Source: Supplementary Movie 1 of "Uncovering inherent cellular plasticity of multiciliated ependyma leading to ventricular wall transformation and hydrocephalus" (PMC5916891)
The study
The authors examine how stable the differentiated state of ependymal cells is. These are the multiciliated glial cells lining the brain ventricles. They study the role of the transcription factor Foxj1 and of culture conditions such as serum level.

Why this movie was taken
It is the low-serum (control) condition, made for comparison with a high-serum proliferation medium. A lateral ventricular wall wholemount from a foxj1CreERt2/+; R26R-tdTomato mouse, given tamoxifen at P7 and imaged at P14, was kept on a collagen-coated membrane insert in control medium (DMEM/F12, 2% FBS) at 37 °C and 5% CO2. Bright signal, shown in greyscale, is tdTomato filling cells in which the foxj1-driven CreER was active; unlabelled cells are not visible. Single panel, one image per hour, about 60 frames, 60 h in total. No clock or scale bar is visible in the frames seen; pixel size is not stated.

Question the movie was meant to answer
What do the labelled cells do over 60 h in low-serum medium, in terms of shape, processes, position and number?

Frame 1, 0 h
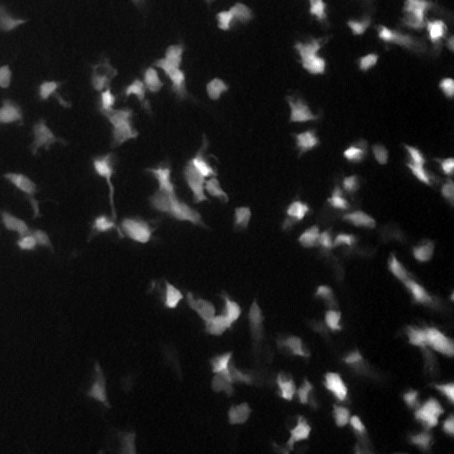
Ependymal cells line the brain ventricles as a one-cell-thick epithelium, held together by apical junctions, and their beating cilia move cerebrospinal fluid. They arise from radial glia, stop dividing before birth, and mature over the first postnatal weeks as Foxj1 drives the motile-cilia programme. In the living brain they rarely, if ever, divide again. The experiment asks whether that identity holds in explanted tissue when serum is kept low. Recombination makes tdTomato permanent, so the marker reports that a cell had an active foxj1 promoter around P7; it would stay on even if Foxj1 were later lost, and it does not show cilia.

At the start, labelled cells form a mosaic of single cells and small clusters, and the dark spaces between them are probably filled largely by unlabelled neighbours. Many bodies are compact and roughly polygonal, as expected for cells packed in an epithelium. The population is not uniform, though: some cells are elongated or tapered, and one sends a long, thin, unbranched process toward a labelled neighbour. Such processes may be radial-glia-like basal fibres of immature ependymal cells or of foxj1-expressing stem cells, or an early response to dissection. Whether cells extend, move, divide or disappear can only be judged from later frames.

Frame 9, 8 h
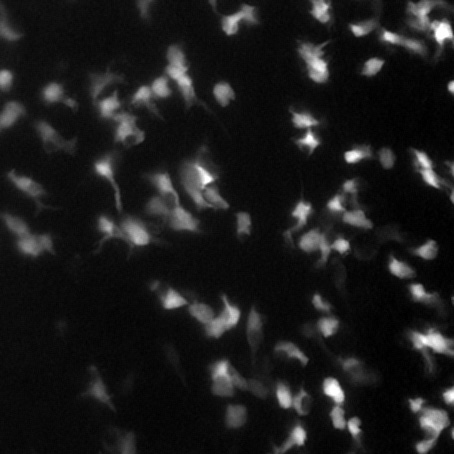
The ependymal sheet is holding together while its cells actively remodel their edges. Most labelled cells can be matched to their 0 h positions and there is no clear gain or loss, so this early period shows neither migration nor proliferation. Several cells grow fine spikes, and one between two clusters becomes star-shaped, which probably reflects actin-driven protrusion as cells adjust to dissection and culture.

The long process seen at the start shortens and thickens, its tip now stopping near the neighbouring cell body. It is therefore a dynamic extension, not a fixed fibre, although that does not settle the cell's identity.

One elongated, two-lobed structure parts between 5 and 7 h into two compact bodies. Two bright bodies were already present at 0 h and no mitotic rounding precedes the split, so two touching cells pulling apart is likelier than division. A few cells come to curve around dark spaces, perhaps unlabelled neighbours or vacuoles; tdTomato cannot distinguish these.

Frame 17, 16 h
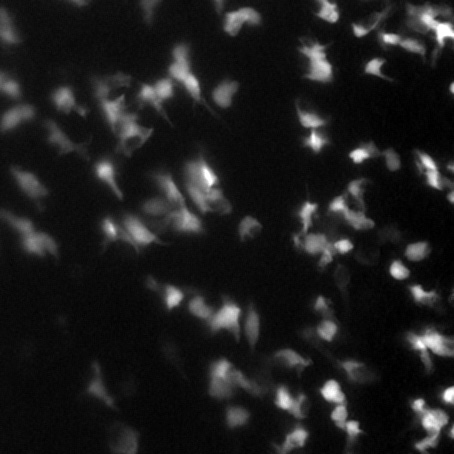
The labelled ependymal cells keep remodelling their edges without dividing or leaving their places. Clusters remain recognisable and I see no clear gain or loss of cells. Cells toward one side of the explant shift together by up to about half a cell width while keeping their neighbours, which fits tissue relaxing or settling on the membrane better than migration.

Protrusion and retraction run side by side. The long process keeps shortening into a stout taper, about half its starting length by 16 h, whereas one compact cell becomes crescent-shaped and grows a pointed tail, and another extends a spike. A hair-thin process on a third cell is long around 12–13 h, then shortens. This turnover probably reflects actin remodelling and changing adhesion.

One tapered cell rounds by about 12 h and stays round and undivided to 16 h, longer than mitosis usually takes, so retraction is likelier. A blocky cell comes to curve around a dark space, again consistent with a vacuole or an unlabelled neighbour.

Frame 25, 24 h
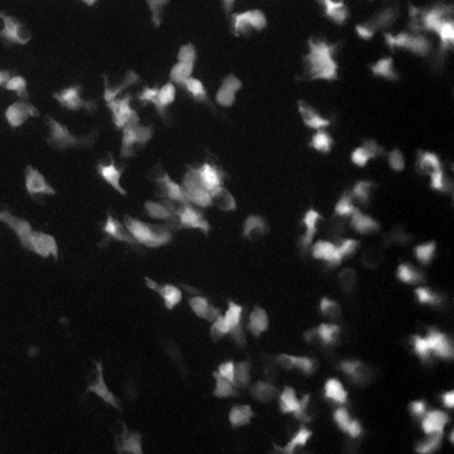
The labelled ependymal cells stay in their neighbourhoods and still show no clear division or loss, while some relax into fuller, more compact shapes. A spindle-shaped cell beside one cluster broadens into an oval body, mostly after 20 h, and two separate neighbours come into broad contact by 20 h. Reduced tension along the cell's long axis, with renewed spreading and adhesion, could explain both.

One cell at the edge of the central cluster hollows out. A dim compartment already swelling at 16–19 h appears by 20–21 h as a rounded dark space inside a thin labelled rim, which could be a fluid-filled vacuole or cytoplasm wrapped around an unlabelled neighbour.

Focus changes between 19 and 20 h, so several cell masses resolve into distinct adjoining bodies; this should not be counted as proliferation. It also sharpens the rim, and it limits what can be said about the long tails that fade from the upper cluster and from the crescent-shaped cell.

Other cells remain spiky, and the cell that sent out the long process keeps a stout tail, so compaction is not universal. One isolated cell alternates between notched and oval outlines and is two-lobed at 24 h, but the lobes remain joined, favouring shape fluctuation over division.

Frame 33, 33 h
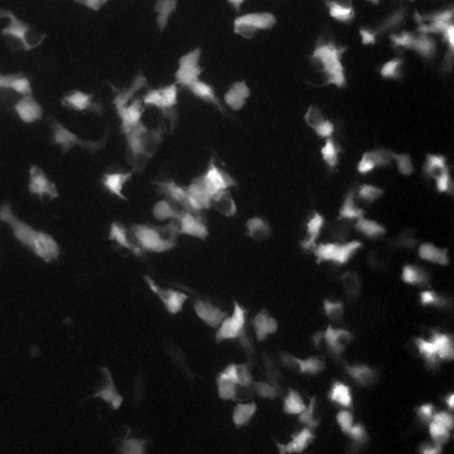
The labelled ependymal cells keep reshaping their borders and contacts while holding their places, with no clear division or loss. The isolated cell that was two-lobed at 24 h becomes a compact, scalloped body by 33 h and stays single, which supports the earlier reading of shape fluctuation; a second isolated cell also turns lobed. Such rounded lobes could reflect cortical contraction or blebbing, but neither cell shrinks or fragments. Beside the central cluster, a small oval cell does become smaller, rounder and brighter, as if its cytoplasm were being concentrated by contraction or by tilting out of the plane.

Contacts also change. Two bodies in the upper cluster lose their visible boundary by about 28–31 h and form one angular mass, probably by pressing together or overlapping. Elsewhere, an arched extension closes the gap between two neighbours by 32–33 h.

Protrusion is local: a bright cell in the central cluster, which already carried a faint hair-like process, builds a broader, pointed spike from about 28 h, while the isolated star-shaped cell loses its long, narrow form. Several cells now curve more clearly around rounded dark spaces, still either vacuoles or unlabelled neighbours.

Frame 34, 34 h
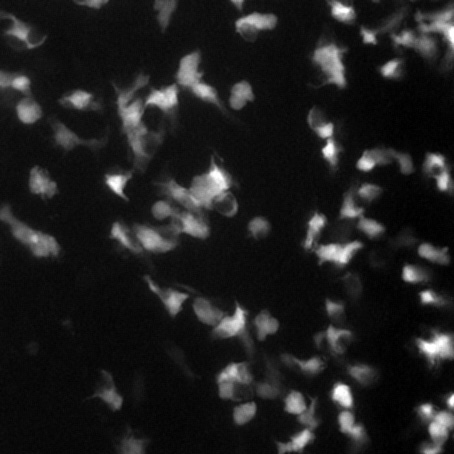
The labelled ependymal cells continue the same slow remodelling, with no division, loss or change of neighbours in this hour. At the edge of the central cluster, the thin tdTomato-filled rim around a dark space goes from an angular outline to a rounder, nearly closed ring. A smooth, rounded outline would fit a pressurised, fluid-filled vacuole pushing the cytoplasm to the periphery, but a labelled cell wrapped around an unlabelled neighbour could look similar, and a small focus shift may sharpen the rim.

The isolated cell below that cluster moves the other way: its shaded, notched side fills in and the body becomes rounder. This may be cytoplasm redistributing or the cell tilting, and one frame of rounding is not evidence of mitosis. The bright cell keeps its pointed spike, and the arched contact between two neighbours persists, so both have lasted beyond a single frame. The lobed isolated cells also remain whole.

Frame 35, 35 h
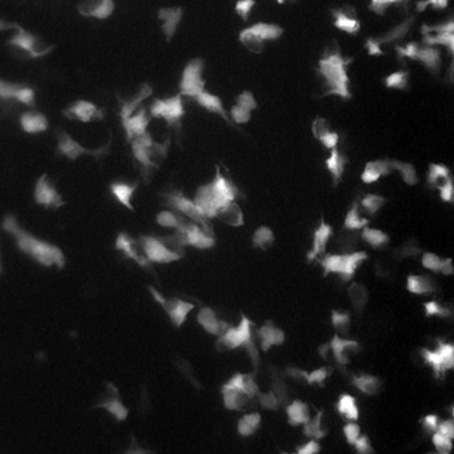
The labelled ependymal cells change shape within the hour but keep their neighbours, again with no clear division or loss. The whole field shifts together by about half a cell width, so this is movement of the explant or stage, not migration.

The near-closed ring beside the central cluster becomes a fuller, angular, tapered profile with a less distinct rim. The rounding at 34 h was therefore transient, which weakens the case for a stable, pressurised vacuole, although a focus change could also soften the rim.

Lobing is equally reversible: one scalloped isolated cell becomes tapered and pointed, while the multi-lobed cell above the central cluster looks more two-lobed. Such fast switching probably reflects local cortical contraction and relaxation, and the lobes stay joined. The isolated cell that had rounded now has a short projection, arguing against mitotic entry. The bright cell's spike and the arched contact persist, so some structures outlast these fluctuations.

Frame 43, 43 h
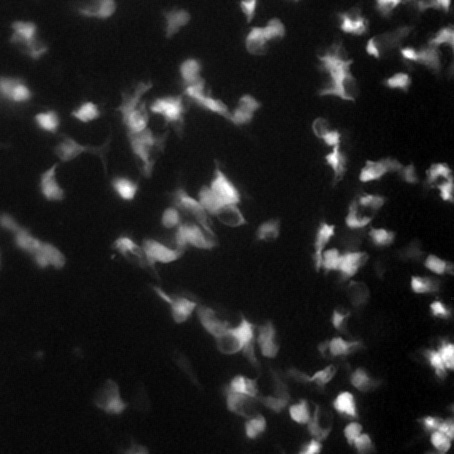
The labelled ependymal cells largely stay in place while trading tails and contacts, with no clear division or loss. The isolated bright cell beside the central cluster, the one that sent out the long process at 0 h, withdraws the last of its tail and is compact by about 40 h, so that retraction has taken most of two days. Nearby, a dim cell's curved process forks from about 38 h, with its new branch reaching toward that cell. Local actin growth and retraction probably drive both changes. Toward one margin, a rounded cell moves about two-thirds of a cell width toward its neighbours beyond the shared drift, the clearest individual displacement so far; it stays single.

The upper cluster's tail touches a two-lobed neighbour by about 36 h and joins it from about 40 h, while its upper body rounds and regains a visible boundary, so the earlier merger was contact or overlap. A blocky cell on the opposite side of the explant now looks like two touching bodies. Without visible mitotic rounding, lobing or separation of overlapping cells is likelier than division.

Two other neighbours now enclose a dark space, which could hold an unlabelled cell, and another hollow sharpens beneath the spiked cell below the central cluster. The central cluster's rim is distinct again, so its 35 h softening was weak evidence against a vacuole.

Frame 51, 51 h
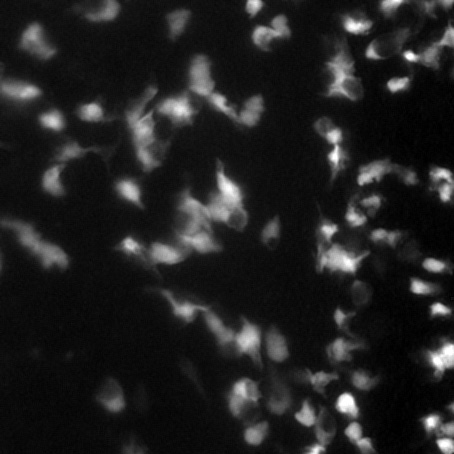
The labelled ependymal cells keep swapping contacts and extensions without a clear division or net movement away from their neighbourhoods. A small round cell beside the central cluster, already compact and bright at 43 h, dims, meets the cluster by 47 h and is no longer distinct by 48 h. By about 50 h a rounded, dim compartment edged by labelled cytoplasm occupies the adjoining part of the cluster. The cell probably spread against or slipped beneath its neighbours; engulfment or death is possible, since it condensed first, but I see no fragmentation.

Protrusion is reversible. The bright cell that had withdrawn its long process grows another tail from about 47 h, while the dim cell's forked process thins and fades. The crescent-shaped cell beside that dim cell touches it with its pointed tip by about 44 h. Below the central cluster, a cell that already had one long arm draws out a second, which reaches a neighbour, probably through local actin growth and adhesion.

The hollow beneath the spiked cell fills in by about 47 h, but a fainter compartment is visible there again by 49–51 h, so a focus change or fluctuating shape fits better than permanent collapse. The central cluster's older hollow persists, smaller and rounder. On the opposite side, the two touching bodies stay joined yet distinct.

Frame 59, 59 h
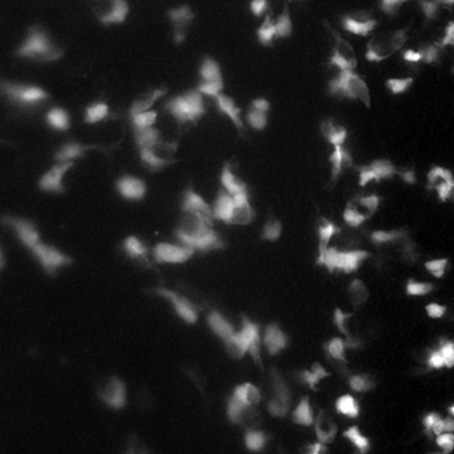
The labelled ependymal cells are still remodelling near the end of the recording, and several now let go of contacts and withdraw extensions. The upper cluster's tail separates from its two-lobed neighbour by about 54 h. The lobes then become more distinct but stay joined, so this is not evidence of division. Below the central cluster, the two-armed cell loses its link to its neighbour and becomes a single tapered body. The bright cell retracts its second tail and is oval by 58 h, while the central cluster's spike shortens. Weaker adhesion with cortical contraction probably drives these changes.

Retraction is not universal: the crescent-shaped cell keeps and broadens its contact with the dim cell above it, whose thin process persists. Across the explant, dim, thin-rimmed profiles enlarge within a spiky pair by 58 h, and a bright crescent next to that pair cups another large, dim oval; these are perhaps flattened lamellae, vacuoles or cytoplasm around unlabelled cells.

Over 59 h in low serum, I see dynamic shapes and contacts but no clear division. Most cells end within a cell width of where they began once shared drift is removed, and the few that moved further drew closer to labelled neighbours rather than dispersing, although overlap limits exact counts. This fits quiescence, but tdTomato cannot confirm retained cilia or Foxj1.

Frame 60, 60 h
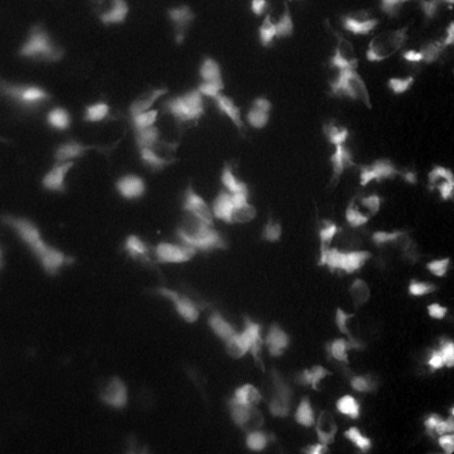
The labelled ependymal cells end the recording still reshaping their edges, with no division, loss or change of neighbours in this last hour. The whole field shifts together by only a few percent of a cell width, again fitting tissue or stage drift rather than migration. A small, lobed cell on one side of the explant smooths its notched upper outline but keeps its pointed arms, probably through local cortical relaxation and cytoplasmic flow.

The dim, rounded compartment at the edge of the central cluster flattens into an oval, while another becomes more distinct in the group below. Their pliability would suit either a vacuole or a labelled cell pressed around an unlabelled neighbour, and a small focus change could contribute. The two-lobed cell beside the upper cluster remains joined, and the dim cell's thin process persists.

Low serum therefore leaves these cells mobile at their edges to the end, while most hold their positions and a few at one margin have drawn closer to their neighbours.

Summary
Ependymal cells form the ventricle's ciliated lining, joined by apical junctions and normally non-dividing. Permanent tdTomato reports foxj1-CreER activity around P7, so the cells remain traceable whatever happens to Foxj1 later. At 0 h, labelled cells form single cells and small clusters, and one sends a long, thin process toward a neighbour. That process lets go at about 5 h, is less than half its length by 24 h and is fully withdrawn by about 40 h; the same cell then grows a second tail from 47 h and loses it by 58 h. The cells otherwise remodel without a lasting direction: spikes and tails grow and retract, lobes appear and smooth out, and contacts form and break. The star-shaped isolated cell of 24 h is rounded by 51 h, while a pair elsewhere becomes spiky and thin-rimmed by 60 h. Several cells enclose dark spaces, clear from about 20 h. Changing actin tension and adhesion probably drive these changes. Clusters stay recognisable, and much of their displacement is shared, including a one-hour jump of the whole field at 35 h, fitting drift or tissue relaxation.

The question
The movie answers most of this. Cells continually reshape, and processes come and go without the population elongating. After removing shared drift, most tracked cells end within one cell width of their start (median about half); a few move up to about 1.4 cell widths, including two at one margin that draw toward labelled neighbours. The number of separable labelled bodies is nearly unchanged from 0 to 60 h, although labelled area grows about 1.4-fold, which spreading, brighter signal or focus could explain. I saw no clear division. One small cell rounds, condenses and merges into the central cluster by 48 h, so a single loss cannot be excluded. Overlap, the 19–20 h focus change and cells crossing the field edge prevent an exact count.

The paper's high-serum movie shows what is absent here: cells become long and aligned, separable bodies rise by roughly 60%, and labelled area grows about 2.7-fold. In its marked high-serum division, the parent rounds for about an hour and daughters separate over the next few hours, so hourly imaging can catch divisions, though a hidden one could be missed. One field per condition limits the comparison, and retained cilia and Foxj1 cannot be judged.

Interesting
First, thin labelled rims surround dark spaces, as beside the central cluster from 20 h and in the spiky pair at 60 h. They could be swelling vacuoles from culture stress or labelled cells wrapping unlabelled ones. Similar rims occur in the high-serum movie, so they are not specific to low serum. I am confident of the rims, not their cause; membrane and nuclear dyes with confocal sections would distinguish these.

Second, the long process withdraws over most of two days while its cell body stays near its neighbours, and the same cell later extends and retracts another tail. It could be an immature, radial-glia-like fibre withdrawing, or an injury response; regrowth shows the cell can still protrude. Retraction is well supported, identity uncertain. Staining fixed explants for GFAP, S100β and cilia, and comparing time points after dissection, would help.

Third, isolated cells reversibly become lobed: one is two-lobed at 24 h, scalloped at 34 h, oval by about 53 h and two-lobed again at 59 h. Cortical contraction is plausible, with good confidence that it is not division because the lobes never part. Faster imaging with F-actin and nuclear reporters, plus myosin inhibition and a death dye, would test this.

